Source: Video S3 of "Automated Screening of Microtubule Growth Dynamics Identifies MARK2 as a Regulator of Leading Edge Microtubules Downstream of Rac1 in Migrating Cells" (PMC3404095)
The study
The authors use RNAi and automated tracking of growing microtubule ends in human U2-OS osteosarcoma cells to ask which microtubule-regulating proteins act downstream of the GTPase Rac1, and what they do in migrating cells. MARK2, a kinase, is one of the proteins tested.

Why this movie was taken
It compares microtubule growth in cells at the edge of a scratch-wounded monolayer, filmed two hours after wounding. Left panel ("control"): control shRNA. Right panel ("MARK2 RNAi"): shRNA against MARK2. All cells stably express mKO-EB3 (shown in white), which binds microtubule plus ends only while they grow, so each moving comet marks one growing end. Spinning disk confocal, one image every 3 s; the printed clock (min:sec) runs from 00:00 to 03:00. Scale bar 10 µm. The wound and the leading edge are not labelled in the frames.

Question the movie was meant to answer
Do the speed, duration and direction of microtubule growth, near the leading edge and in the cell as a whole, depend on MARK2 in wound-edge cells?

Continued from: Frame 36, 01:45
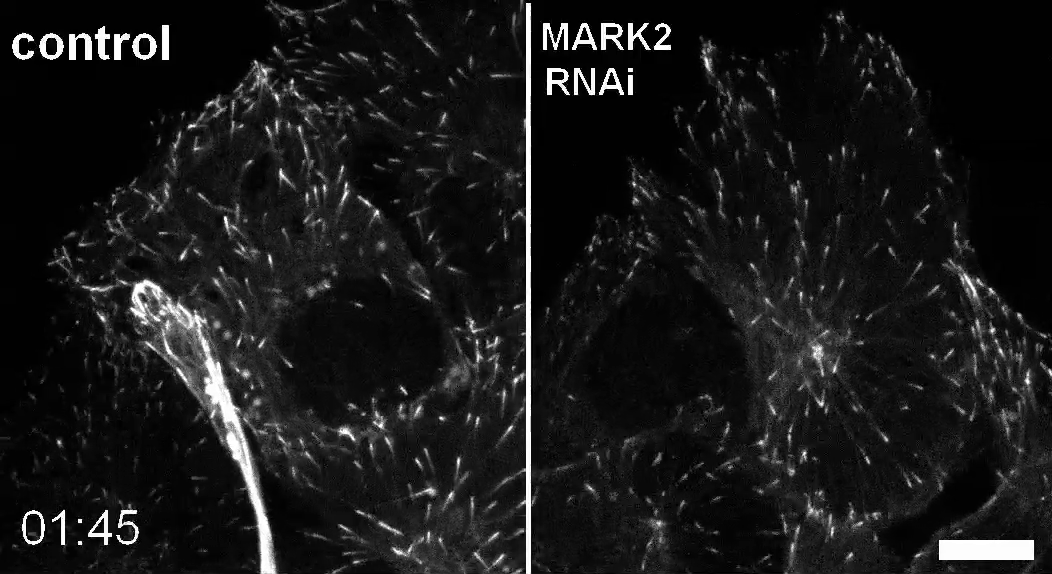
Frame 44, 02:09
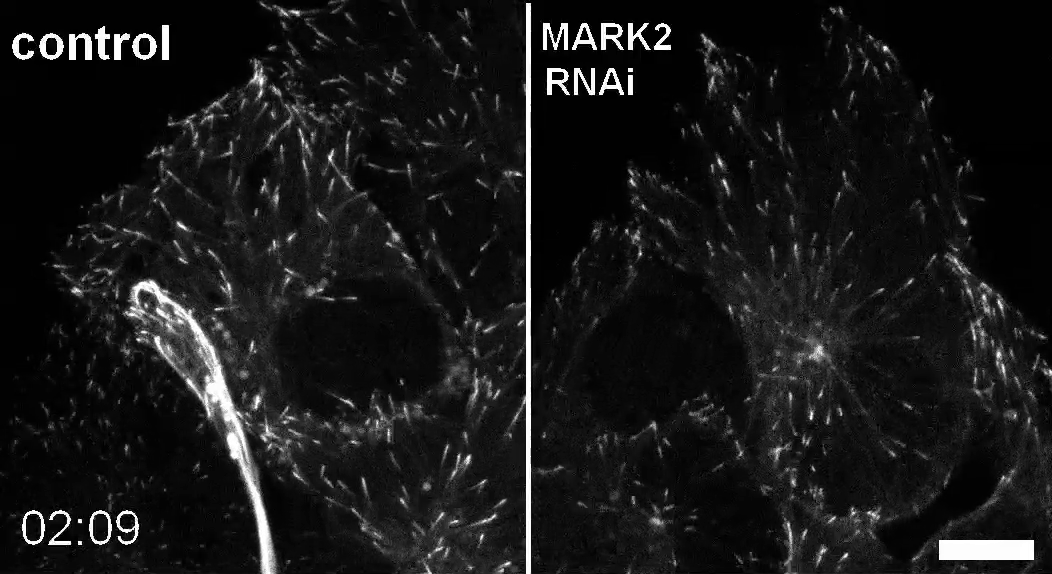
The control cell's curved microtubule recovers from its slowdown. Its plus end picks up to about 16 µm/min after 01:45 and by 01:54 has grown into the comets at the rear nuclear border, still capped. Its run over or under the nucleus spans about 13 µm in a little under a minute, so a transient slowing did not lead to catastrophe. The slow dot-like tip behaves differently: it stalls by 01:48 and is gone by 01:51, with focus loss still possible. The tip that entered from the process side sustains about 15 µm/min and also reaches the rear border by 02:09.

At the wound-side nuclear border, several ends follow one another. One emerges by 01:48, grows about 3 µm, then slows and fades by 02:06; a second appears nearby at 02:00 and a third leaves the border at 02:03. By 02:09 the last two run in tandem along almost the same line, so successive microtubules probably share a track. Other ends line up along the border with the neighbouring cell, probably guided by the membrane or existing microtubules.

In the EB3-rich process, the coated microtubules still loop around a blunt end that has not moved, which favours bent or buckled microtubules.

In the MARK2-depleted cell, the probable centrosome becomes compact at 01:54 and looser again, while comets radiate outward, many toward the lobed margin. Both margins hold nearly still, so MARK2's effect on growth still requires population tracking.

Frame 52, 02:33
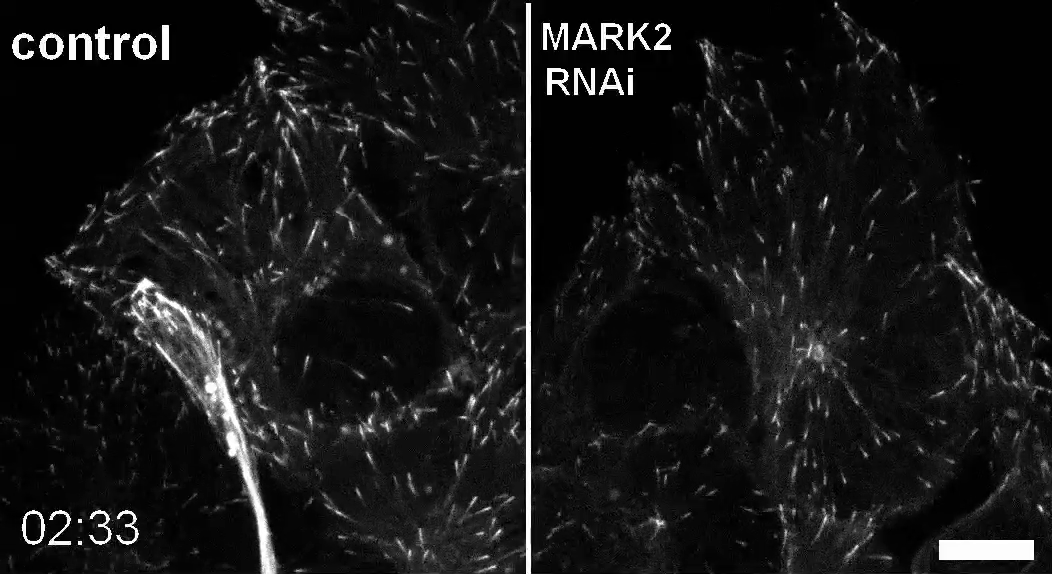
The control cell again has plus ends growing in opposing directions over or under its nucleus. Near the wound-side nuclear border, the two comets in tandem keep to one line until the trailing one fades by 02:24, which supports the idea of successive microtubules sharing a track. The leading tip advances about 3 µm from 02:21 to 02:33, roughly 16 µm/min, curving with the nuclear outline and trailing faint EB3. A second tip grows rearward at about 13 µm/min, while a third heads toward the probable wound at about 15. A fourth, also aimed wound-ward, slows after 02:18 and then scarcely moves, its comet faint but still visible, so slowing need not end a run at once.

In the EB3-rich process, the loop opens into splayed microtubules meeting at a pointed end that has not shifted, probably because bent microtubules straightened or shortened.

In the MARK2-depleted cell, the aster's focus loosens into short comets by 02:33 while radial growth continues. Margins barely move, and MARK2's effect remains unresolved.

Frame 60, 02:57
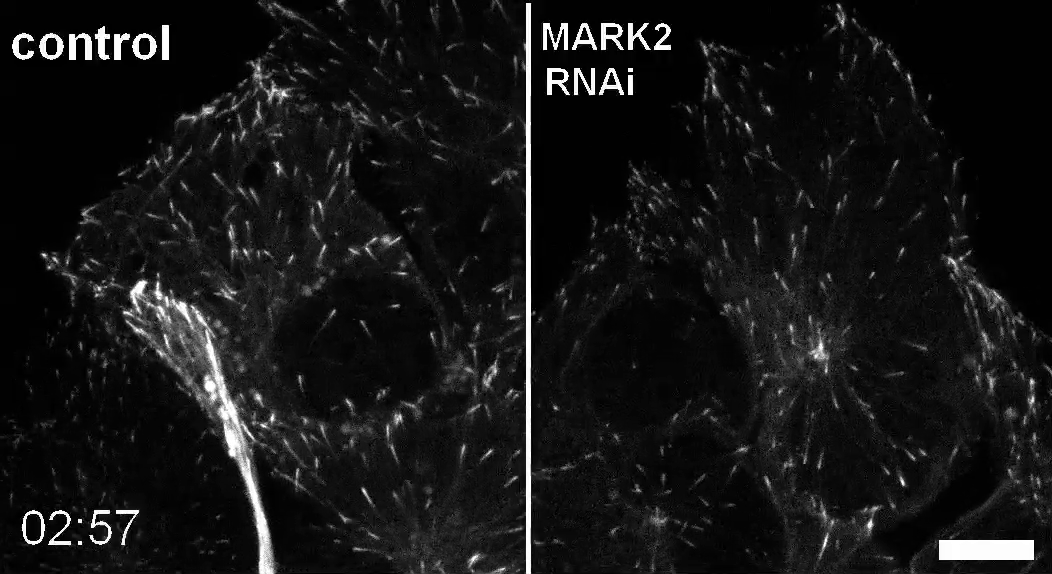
A stalled microtubule in the control cell appears to have resumed growth. The wound-ward tip that had scarcely moved since 02:18 stays put and faint until 02:39. It then regains a bright EB3 comet by 02:42 and advances about 4.4 µm by 02:57, roughly 14 µm/min, matching its wound-ward neighbour's pace of about 14. An end can therefore stall for some 20 s with only a trace of EB3 and then return to normal growth, probably because a small cap survived or was rebuilt. Nearby, the rearward tip grows into the comets at the rear border by 02:45. The leading tip on the curved track reaches the nuclear border around 02:48 and fades beyond it, while a follower grows along the same arc before slowing, strengthening the idea of a shared track. Two more ends enter from the rear border and grow toward the probable wound.

Between nucleus and wound margin, comets cluster at mixed angles, either from crossing microtubules or local, perhaps Golgi-based, nucleation. The EB3-rich process rearranges its splayed microtubules while its end stays put.

In the MARK2-depleted cell, the aster's focus is compact again by 02:45 and radial growth persists. Both margins barely move. Thus growth continues without visible failure, but whether MARK2 tunes its speed, duration or direction requires pooled tracking.

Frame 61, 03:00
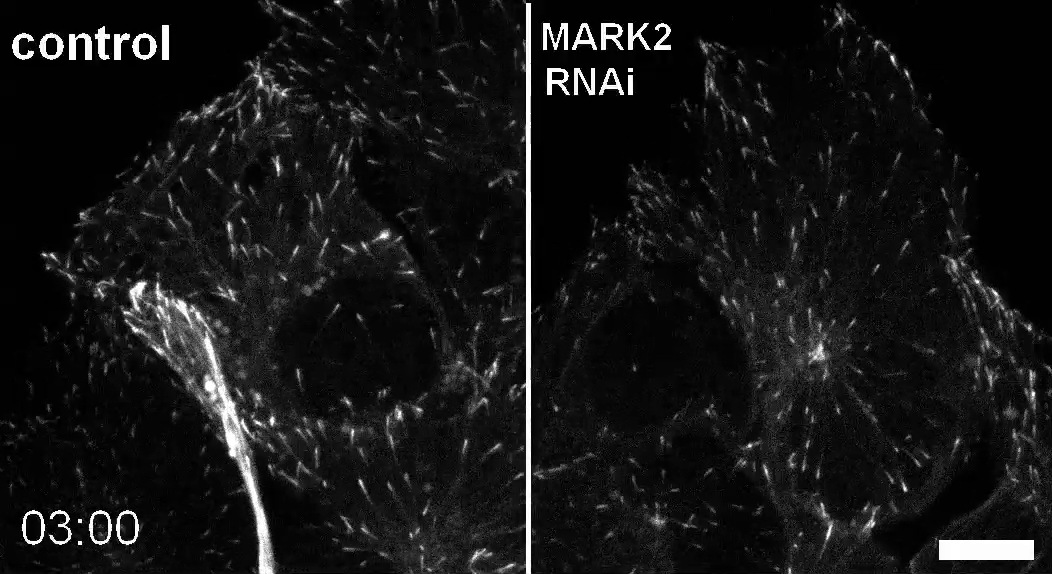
Growth is still under way in both cells as the film ends, at different paces. In the control cell, three ends over or under the nucleus head toward the probable wound, each gaining about 0.55 to 0.75 µm in the last 3 s (11 to 15 µm/min) with EB3 comets intact; one of them is the end that had stalled and resumed. The follower on the curved track gains only about 0.4 µm and its comet dims, so it is probably losing its cap or leaving focus. The EB3-rich process keeps its end in place. In the MARK2-depleted cell, comets still radiate from the aster and line the margin.

Over three minutes, polymerization in both cells far outpaced edge movement, so depleting MARK2 did not stop growth or its radial spread. Across all trackable comets, the two cells differ most in the outermost 5 µm facing the probable wound. There the control's ends grow at a median of about 9 µm/min and only a quarter point within 45° of straight outward, the rest running more along the edge. In the depleted cell the median is about 12 µm/min and 40 to 50% point outward. Farther in, directions relative to the edge are similar, and visible runs average 18 to 21 s in both zones of both cells. One cell per condition, with different edge shapes, cannot show that MARK2 causes the difference.

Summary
In both cells, microtubules grow outward and explore the cytoplasm, and EB3 marks each plus end only while it grows. In the control cell, individual ends over or under the nucleus mostly grew at roughly 9 to 17 µm/min, both rearward and toward the probable wound, and they started and stopped independently. One curved run covered about 13 µm between 01:00 and 01:54, slowing near 01:42 but then recovering. Other ends slowed and lost EB3 (01:06 to 01:15, 01:48 to 01:51), which suggests a lost GTP cap, although shrinkage itself is unseen and leaving focus would look similar. One end stalled from about 02:18 to 02:39 and had resumed by 02:42.

In the MARK2-depleted cell, comets radiated from a probable centrosome throughout, most within 30° of straight outward, and others kept reaching its lobed margin. Both outlines largely persisted, with local shifts of about 1 to 2 µm at pointed tips and lobes. The microtubule array therefore renewed itself far faster than the edges moved. Overall signal fell by more than a third in both panels, probably from bleaching, so slow dimming alone says little.

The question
The movie answers this only partly. MARK2 depletion did not abolish plus-end growth or stop ends reaching the margin, assuming the knockdown worked. Tracking comets in both cells shows a local difference. Within 5 µm of the wound-facing edge, growth was slower in the control (median about 9 µm/min, against 12) and more often ran along the edge: 25% of control runs lay within 45° of straight outward, against 39 to 50% in the depleted cell, depending on how finely the edge is followed. Both halves of the film agree. Between 5 and 12 µm in, directions were similar (63 to 70% outward) and speeds were about 12 and 15 µm/min. Visible runs averaged 18 to 21 s in both cells, so no clear difference in duration appears.

This is one cell per condition, and edge shape, crowding of comets and focal plane could each contribute. A rougher version of the same measurement on the study's isolated cells did not show the difference (26% outward in a control, 20% in a depleted cell). The movie therefore suggests, but cannot establish, that MARK2 affects growth direction and speed at the leading edge. Pooled tracks from many wound-edge cells are needed.

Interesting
1. Two control microtubules slowed and then recovered: one kept a bright EB3 spot (01:42 to 01:54), the other only a trace (02:18 to 02:42). An obstacle may slow growth without removing the cap. Fairly sure of the first; moderately sure of the second, since two ends could be confused. Test: faster imaging with labelled tubulin to see pauses and shrinkage.

2. Comets followed one another along nearly the same line beside the nucleus (02:03 to 02:21, 02:39 to 02:57). New ends may grow along existing microtubules, or the nuclear surface may steer them. Fairly sure of the shared path, unsure of its cause. Test: image tubulin, EB3 and the nuclear envelope together in three dimensions.

3. The depleted cell had a persistent aster whose focus alternated between compact and loose (00:57 to 01:18, 02:33 to 02:45), while the control had no obvious focus. Depletion is unlikely to explain the aster, because neighbours in the control panel show converging comets and an isolated control cell in a companion movie has a similar bright focus with radiating comets. The difference here is probably focal plane or cell variation. Test: count comets leaving labelled centrosomes in many cells, with rescue by RNAi-resistant MARK2.

